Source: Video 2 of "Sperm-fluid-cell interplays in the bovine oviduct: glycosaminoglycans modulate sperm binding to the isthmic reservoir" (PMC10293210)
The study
The authors culture fragments of cow isthmus (the first part of the oviduct, where sperm are stored) for four days until they form hollow epithelial spheroids. They add bull sperm and test how oviduct fluid and its components affect the interaction between sperm and epithelium.

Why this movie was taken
It illustrates the co-culture assay itself. Live spheroids, selected to be about 100 µm across, round, without folds and with motile cilia on the outside, are shown after the addition of frozen-thawed, Percoll-washed bull sperm. In the standard assay, 20 spheroids are incubated with 1 million sperm per mL in 65 µL at 38.8 °C. The caption does not give the medium; it is probably the control medium (Tyrode lactate pyruvate, TLP), but this is unsure. Single view, apparently transmitted light, with no stated fluorescent marker. No clock or scale bar is visible in the frames supplied; frame interval, time after sperm addition and magnification are not given. About half of the file's frames are duplicates.

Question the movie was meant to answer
How do sperm and the spheroid surface behave when they are together?

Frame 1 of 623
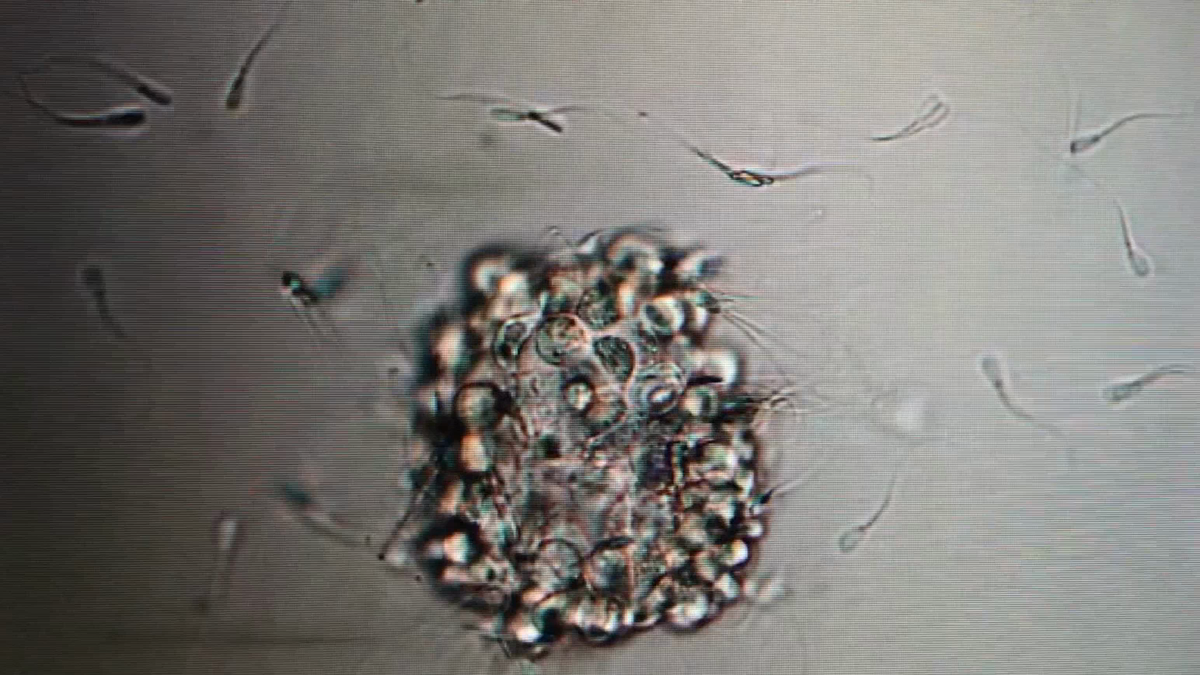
The isthmic epithelium has rebuilt itself here as a hollow ball with its apical face outward, so the surface that would line the oviduct lumen is exposed to sperm. Isthmic epithelium combines ciliated cells, which move fluid, with secretory cells, which condition it. In cattle, other work shows sperm binding mainly to ciliated cells through the head: proteins over the acrosome, including seminal-plasma BSPs, recognise fucosylated glycans and annexins on the epithelium. Binding builds the sperm reservoir and prolongs sperm life; capacitation and hyperactivation help release them. The assay asks how readily sperm attach, and later how oviduct fluid alters that.

Contact has already begun. Along one flank, several sperm have their heads at or among the bulging epithelial cells and their flagella fanning into the medium, the orientation expected of head-first binding. They gather in tufts rather than evenly, perhaps because receptive ciliated cells are patchy or because sperm entangle one another. Many other sperm lie free around the spheroid, and a freeze-thawed sample probably includes some immotile cells. The domed surface cells remain packed together, but cilia are not clearly resolved. One frame cannot show flagellar or ciliary beating, or distinguish firm attachment from a passing collision.

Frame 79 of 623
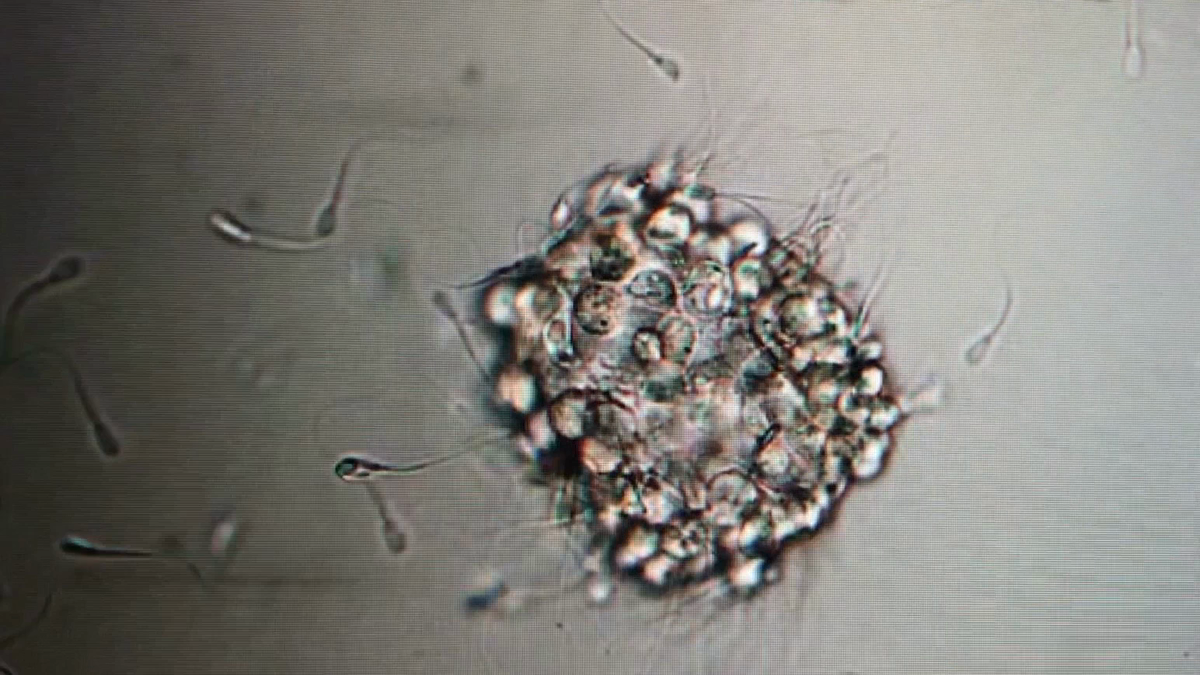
The bound sperm travel with the epithelium, so the tufts are firmly attached rather than passing collisions. The spheroid turns progressively through roughly 35 degrees and shifts sideways. Its recognisable domed cells keep their neighbours, so it rotates as a coherent ball, and the flank bearing the tuft swings round with flagella still splayed outward. Free sperm come and go around it, changing position and heading independently, as motile cells would.

The torque most likely comes from cilia on the outward-facing apical surface: with no wall to brace against, the beat that would move fluid along the oviduct turns a loose spheroid instead. In the authors' companion movie of spheroids before sperm addition, neighbours also turn, some in opposite directions, and the caption credits ciliary beating. Sperm are therefore not needed, although flagella tethered on one side could still add to the torque. Cilia remain unresolved here, and bulk flow could explain some of the sideways shift.

On the opposite flank, at least two sperm lie with their heads side by side, facing outward some 30 µm from the surface, and several flagella sweep back toward the rim. A single sperm nearby holds the same posture. Both stay beside the same cells as the ball turns, perhaps snagged by their tails rather than bound through head receptors. Frozen-thawed bull sperm readily agglutinate head to head, mostly in pairs (PMC7463926).

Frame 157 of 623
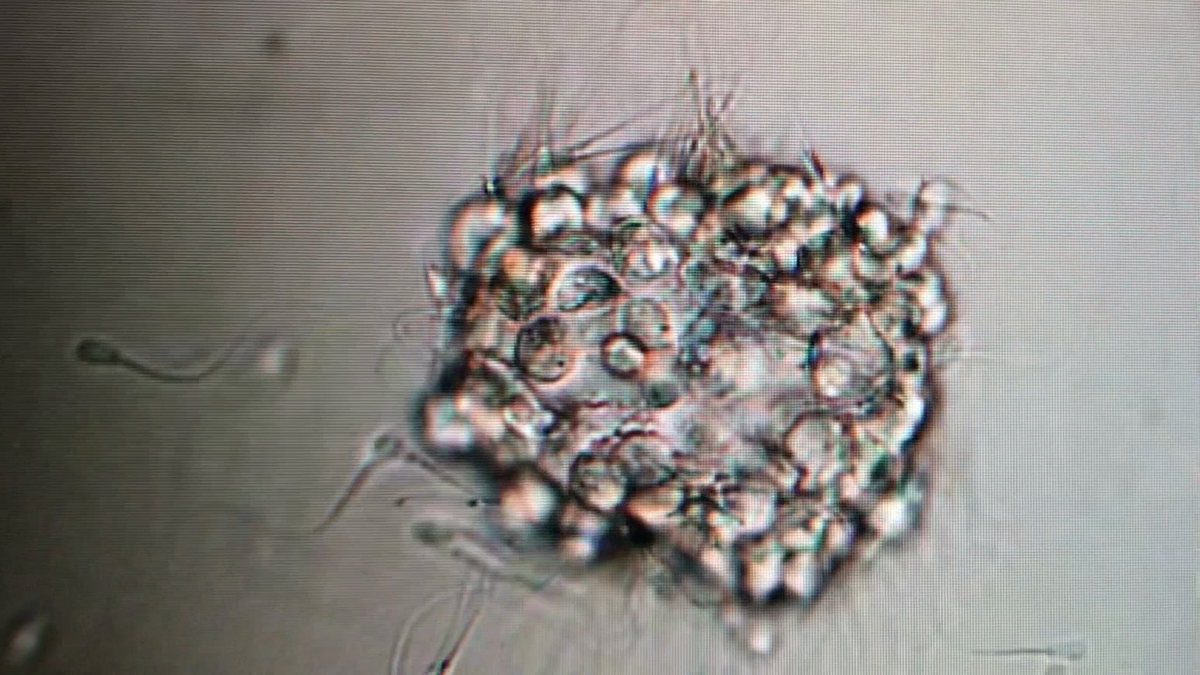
Sperm now seem to be held by the epithelium in two different ways. The spheroid turns through roughly another 35 degrees, its surface cells again keeping their neighbours, and the head-bound tufts swing round with it, their flagella still splayed outward. Its enlargement is a change of magnification, since cells and spaces grow together, so it is not fluid swelling.

On the flank opposite the tufts, the cluster of joined sperm and the single sperm beside it keep their heads outward and travel round with the same cells by about the same angle. This strengthens the idea of snagging by the tail, perhaps in mucus or among other flagella. The cluster alternates between a broad fan and a narrow, dark profile, so it probably still beats and rolls. An attachment count would need to separate such sperm from those bound by the head.

On another flank, a free sperm arrives head-first and touches the rim with its flagellum outward. In later images a head-in sperm lies progressively farther along the rim, about 15 µm in all. If it is one cell, it is exploring the surface rather than anchoring, although its identity cannot be proved. The continued turning implies sustained torque.

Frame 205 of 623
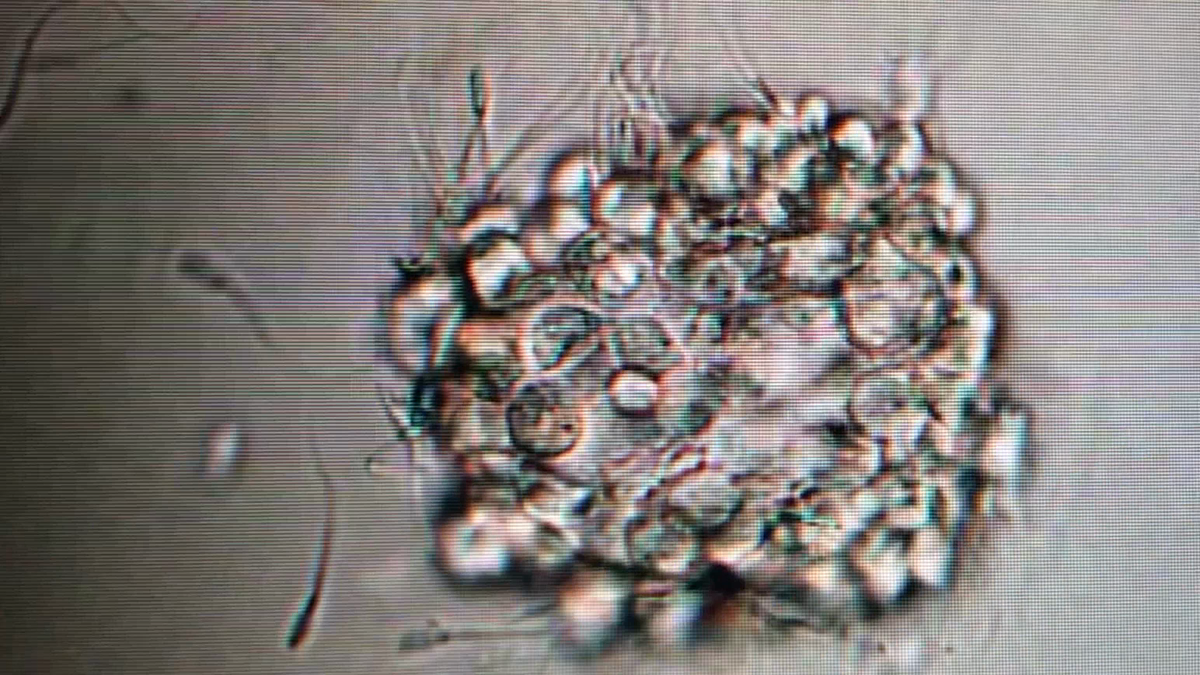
Something is still turning the spheroid at a nearly steady rate: it swings through roughly another 20 degrees, about the same per frame as before. The rounded, granular cells and those at the rim turn together, and the same face stays in view, so it spins like a wheel rather than rolling. Lasting torque, most likely from cilia, explains this better than chance collisions. Magnification rises again, so the apparent growth is not swelling.

The tufts stay anchored to the same part of the epithelium while their flagella repeatedly change curvature, so these bound sperm probably still beat. Elsewhere, meetings do not end in binding: a sperm close to one flank is progressively farther away soon afterwards, apparently heading outward. Being near the epithelium is therefore not enough for capture, although sperm quality or contact angle could matter as much as local receptors.

On the flank opposite the tufts, the cluster of joined, head-outward sperm is carried beyond the edge of view along with its site on the rim, so its disappearance is not release. The single head-outward sperm beside it keeps its place at the same cells, still apparently held by its tail.

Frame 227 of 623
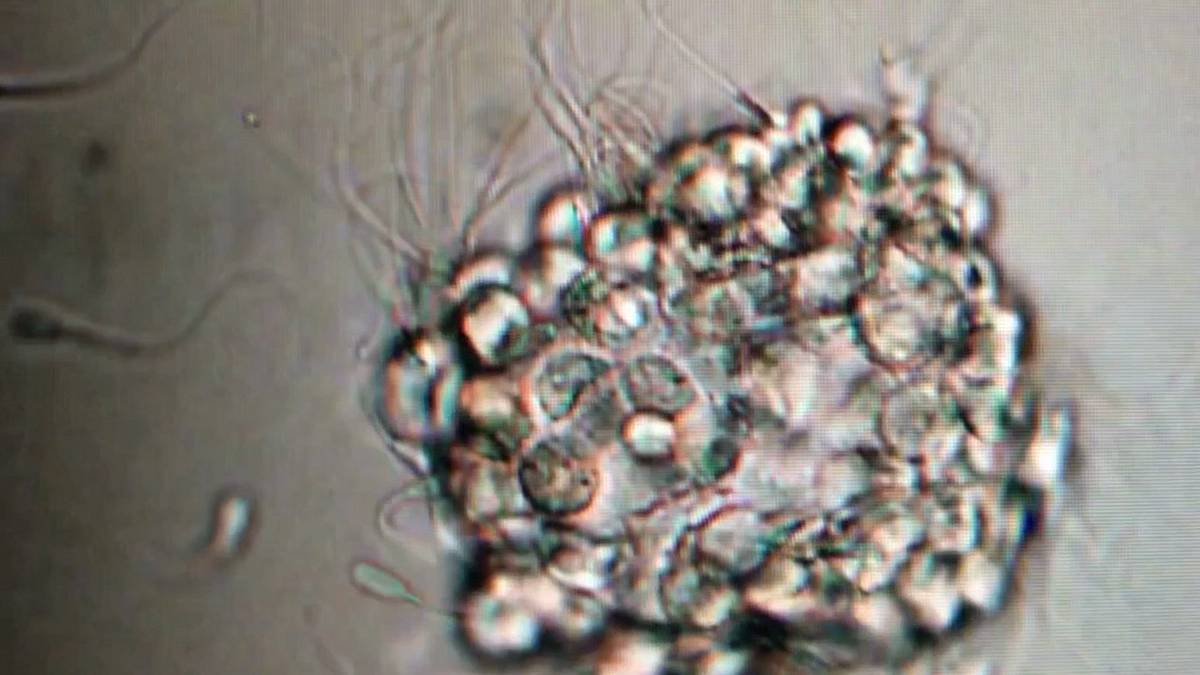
Sperm are leaving the epithelium's surroundings while the anchored tufts stay put. One free sperm moves away head-first, its flagellum trailing back toward the spheroid, and another disappears from beside the flank. Their independent paths suggest self-propulsion rather than shared drift. A sperm held head-outward among the tufted flagella also disappears early, so it was probably never bound by its head, although it could have left focus. The tufts stay rooted at the same rim cells while their flagella bend and splay. More flagella become distinct, but a focus shift could explain that without new binding.

On the opposite flank, the single tail-held sperm is carried to the edge of view along with its own cells, so losing sight of it is not release. Another head-outward sperm appears beside different cells nearer the tufts, while the edge of the first is still just in view. They are therefore two cells, and the newcomer is probably a free swimmer passing the rim.

The spheroid turns about 6 degrees, in two steps of about 3 degrees between distinct images. This matches its earlier steps within error, so the smaller total reflects how few new images fall here, not a weaker torque.

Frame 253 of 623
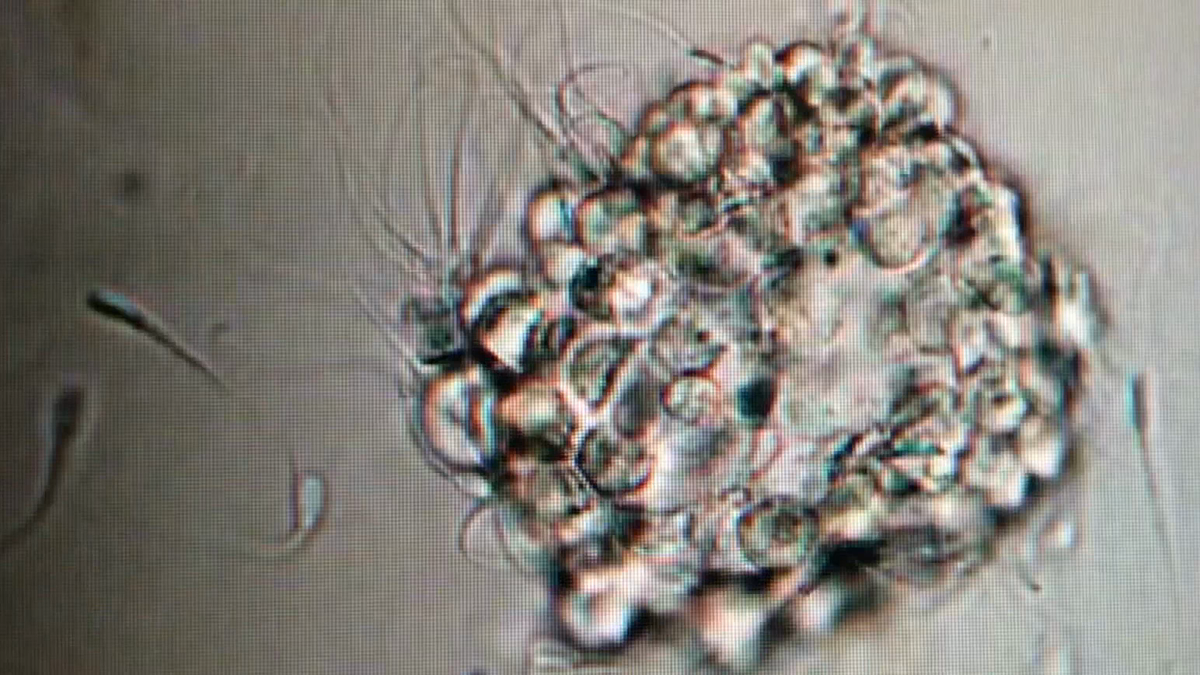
A sperm next to the epithelium leaves under its own power, its head leading and flagellum trailing, and travels more than half a spheroid width. Its head alternates between a broad, pale paddle and a dark, narrow profile, as the flat head of a bull sperm would if the cell rolled while swimming, though focus may contribute. Nearby, another sperm with a curved flagellum makes little headway, so motility varies within this thawed sample. A third appears beside the flank opposite the tufts and moves along it without visibly attaching.

The tufts remain rooted, and a looped flagellum farther along the rim appears to ride with the surface, so it is probably held too. Binding thus persists while neighbours pass freely, consistent with selective capture.

The spheroid turns about 14 degrees in four steps of about 3.6 degrees between distinct images, so its torque is still nearly steady. An interior cell's bright centre becomes granular, more likely through changed focus or slight tilt than a cellular response.

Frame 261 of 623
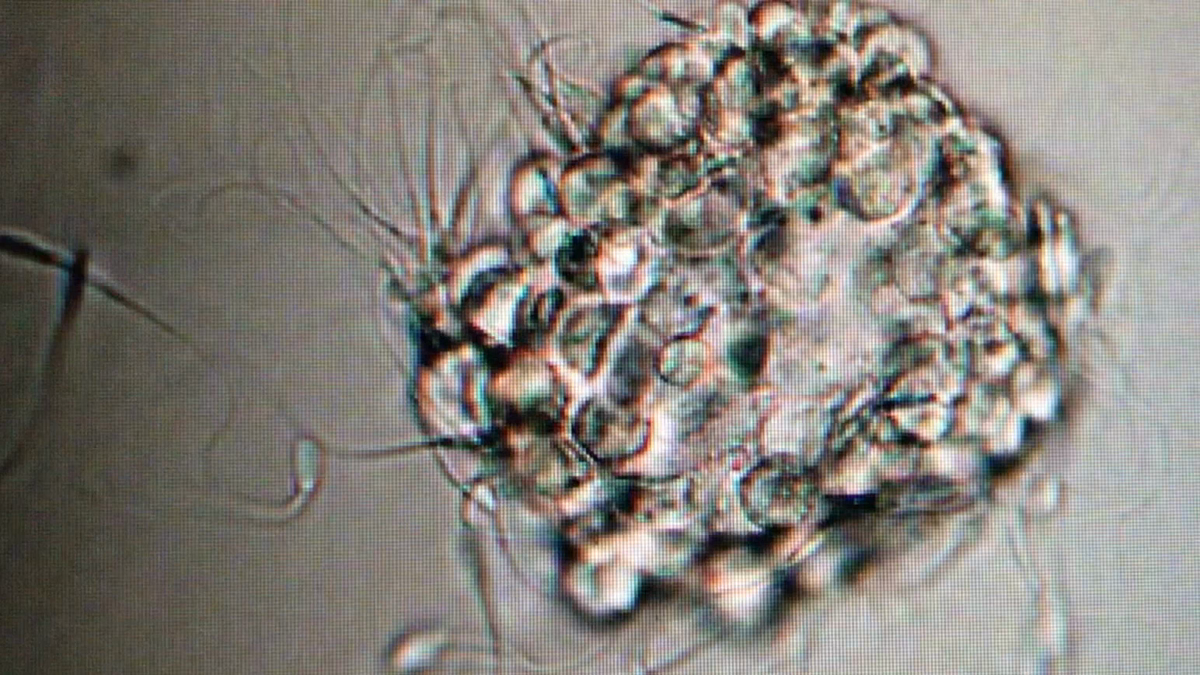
Two motile sperm swim away from the epithelium while the bound group stays anchored. Both move head-first, and their paths cross beyond the tufts, whereas the sperm with the curved flagellum makes no clear headway, again showing uneven motility in the thawed sample. They all seem motionless early on, but that reflects repeated frames rather than a swimming pause.

On the flank below the tufts, a straight flagellum now reaches outward from the rim, thickening toward the epithelial cells. It may belong to a newly arrived sperm probing or binding head-first, or be the looped flagellum there straightening out. Only persistence would show binding. Around the lower side of the spheroid, other sperm come into view, one with its head outward and its flagellum toward the surface, so traffic continues in both directions.

The tuft flagella change curvature, so bound sperm probably still beat. The spheroid itself turns only a few degrees; most of its displacement is shared by the whole field and implies no propulsion.

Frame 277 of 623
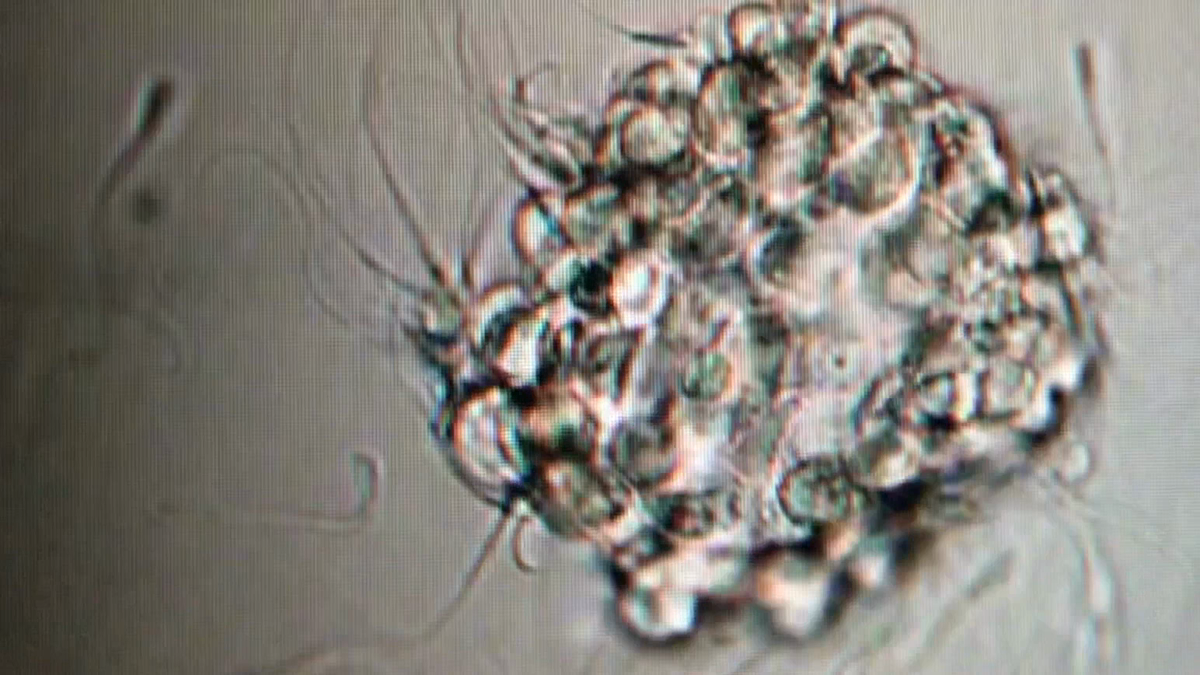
The site below the tufts now looks more like a lasting attachment. A straight flagellum still leaves the rim beside the same epithelial cells and rides with them as the spheroid turns. It lies about 50 degrees from the outward-reaching flagellum seen before, far more than the spheroid's own turn of roughly 8 degrees, as if a bound sperm pivots about its head. A short hooked flagellum at the same spot suggests a second sperm, so identities may be exchanged, and tail entanglement remains possible.

Swimmers keep passing without capture. Of the two departing sperm, one leaves view; the other heads alongside the flank, its tail trailing. Another appears beside the opposite flank and swims past head-first. The curved-flagellum sperm changes bend yet gains little ground, so it is beating without effective propulsion.

Fewer tuft flagella are distinct, but focus has shifted and their roots remain at the rim, so detachment cannot be inferred. The spheroid turns again at roughly its earlier pace.

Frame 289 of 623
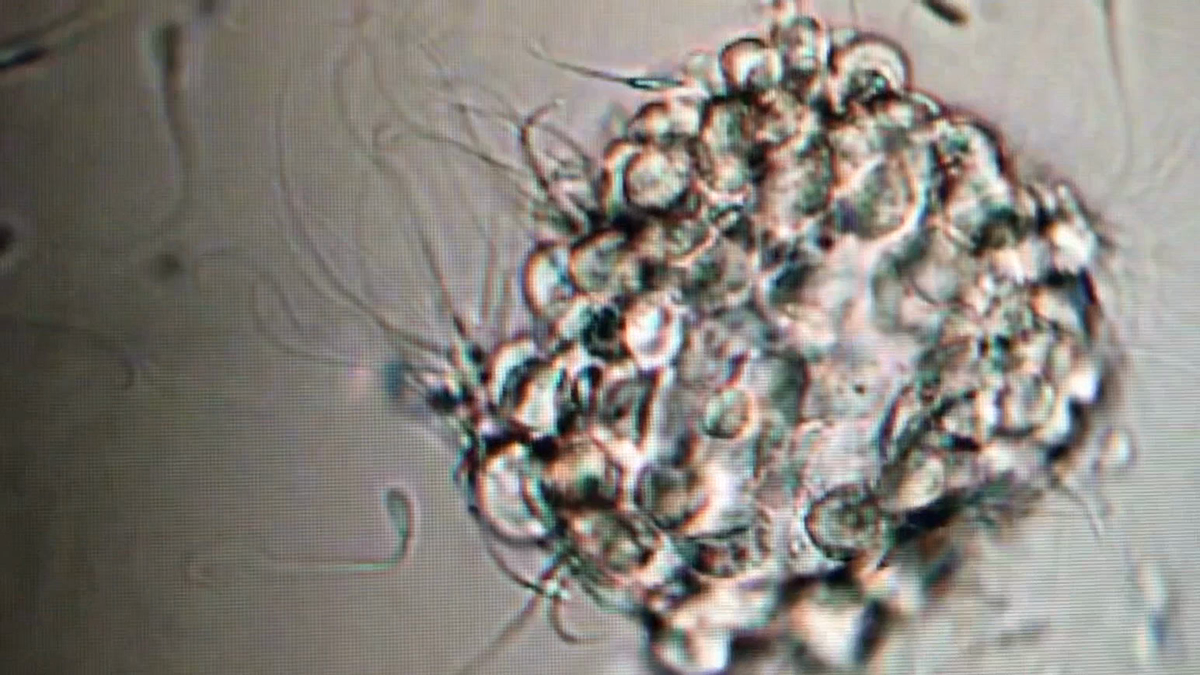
The attachment site below the tufts now looks like a small cluster rather than one bound sperm. At least three flagella root there: the straight one, the hooked one and a curved one lying along the rim. The straight flagellum keeps its root beside the same cell while its shaft swings back by about 15 degrees, as a beating sperm held by its head would. The hooked and curved flagella were already there, so they are not newly bound; they are probably neighbours in the same receptive patch, or entangled with it.

Higher on the flank, a narrow sperm head lies against the epithelium with its flagellum pointing outward, and it moves with the cells beside it, as expected of head-first binding. It is not a new arrival: a head and outward flagellum have occupied this same spot since frame 1, through about 125 degrees of turning. Many tuft flagella are distinct again, supporting focus, not detachment, as the reason they faded.

Two free sperm on opposite sides swim on head-first without capture, while the curved-flagellum sperm mostly shares the field's drift and keeps its hooked bend, perhaps from freeze-thaw damage. The spheroid turns another 4 degrees, its slow torque persisting.

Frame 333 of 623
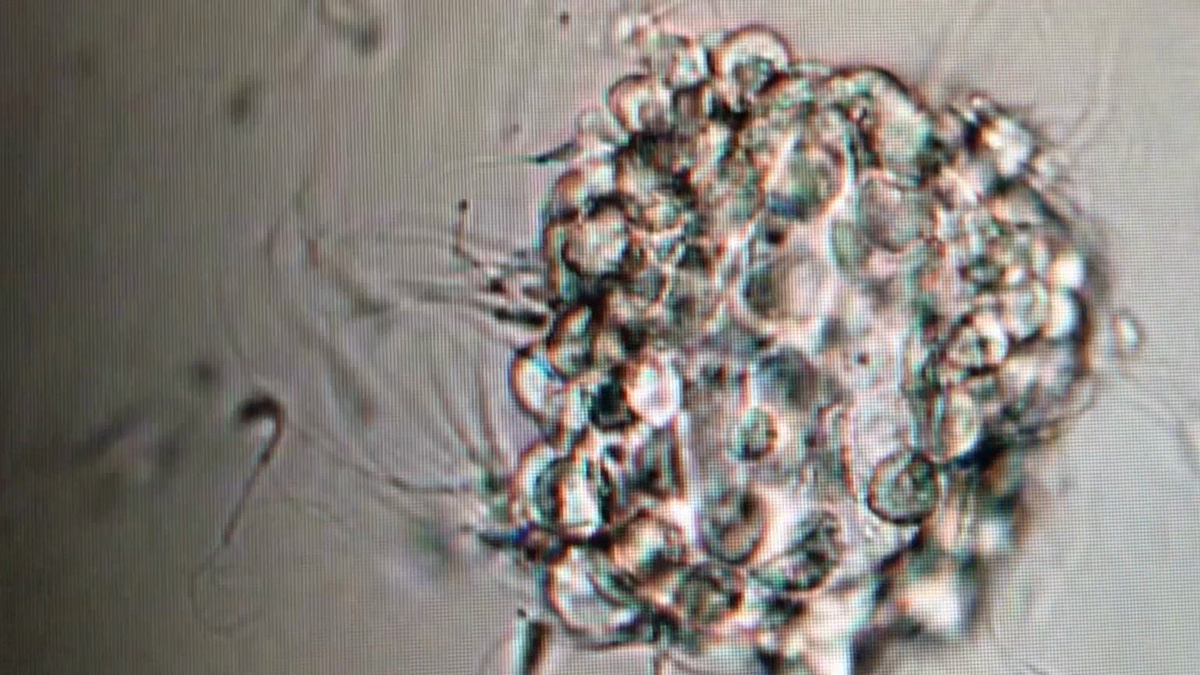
The single sperm high on the flank now has stronger evidence of head-first binding. As the spheroid turns through roughly 22 degrees, this sperm swings round by about the same angle, its narrow head staying against the epithelium and its flagellum outward. The two main tufts also stay rooted while their flagella keep changing curvature, so bound sperm probably still beat. The pull of those flagella has not visibly dislodged them, and the same epithelial face stays in view as the torque persists at about its earlier rate.

The small cluster below the tufts holds as well. Its straight and hooked flagella stay rooted beside the same cells through several changes of curvature, until the edge of view cuts across the site late in this interval.

The curved-flagellum sperm needs reassessment: it now moves clearly away from the epithelium, slowly at first and then faster, against the drift of nearby debris, with a dark head end leading and its flagellum trailing. Its earlier poor progress was therefore not permanent immobility; perhaps its beat changed or it had been briefly stuck to the dish. Other free sperm still pass without clear capture.

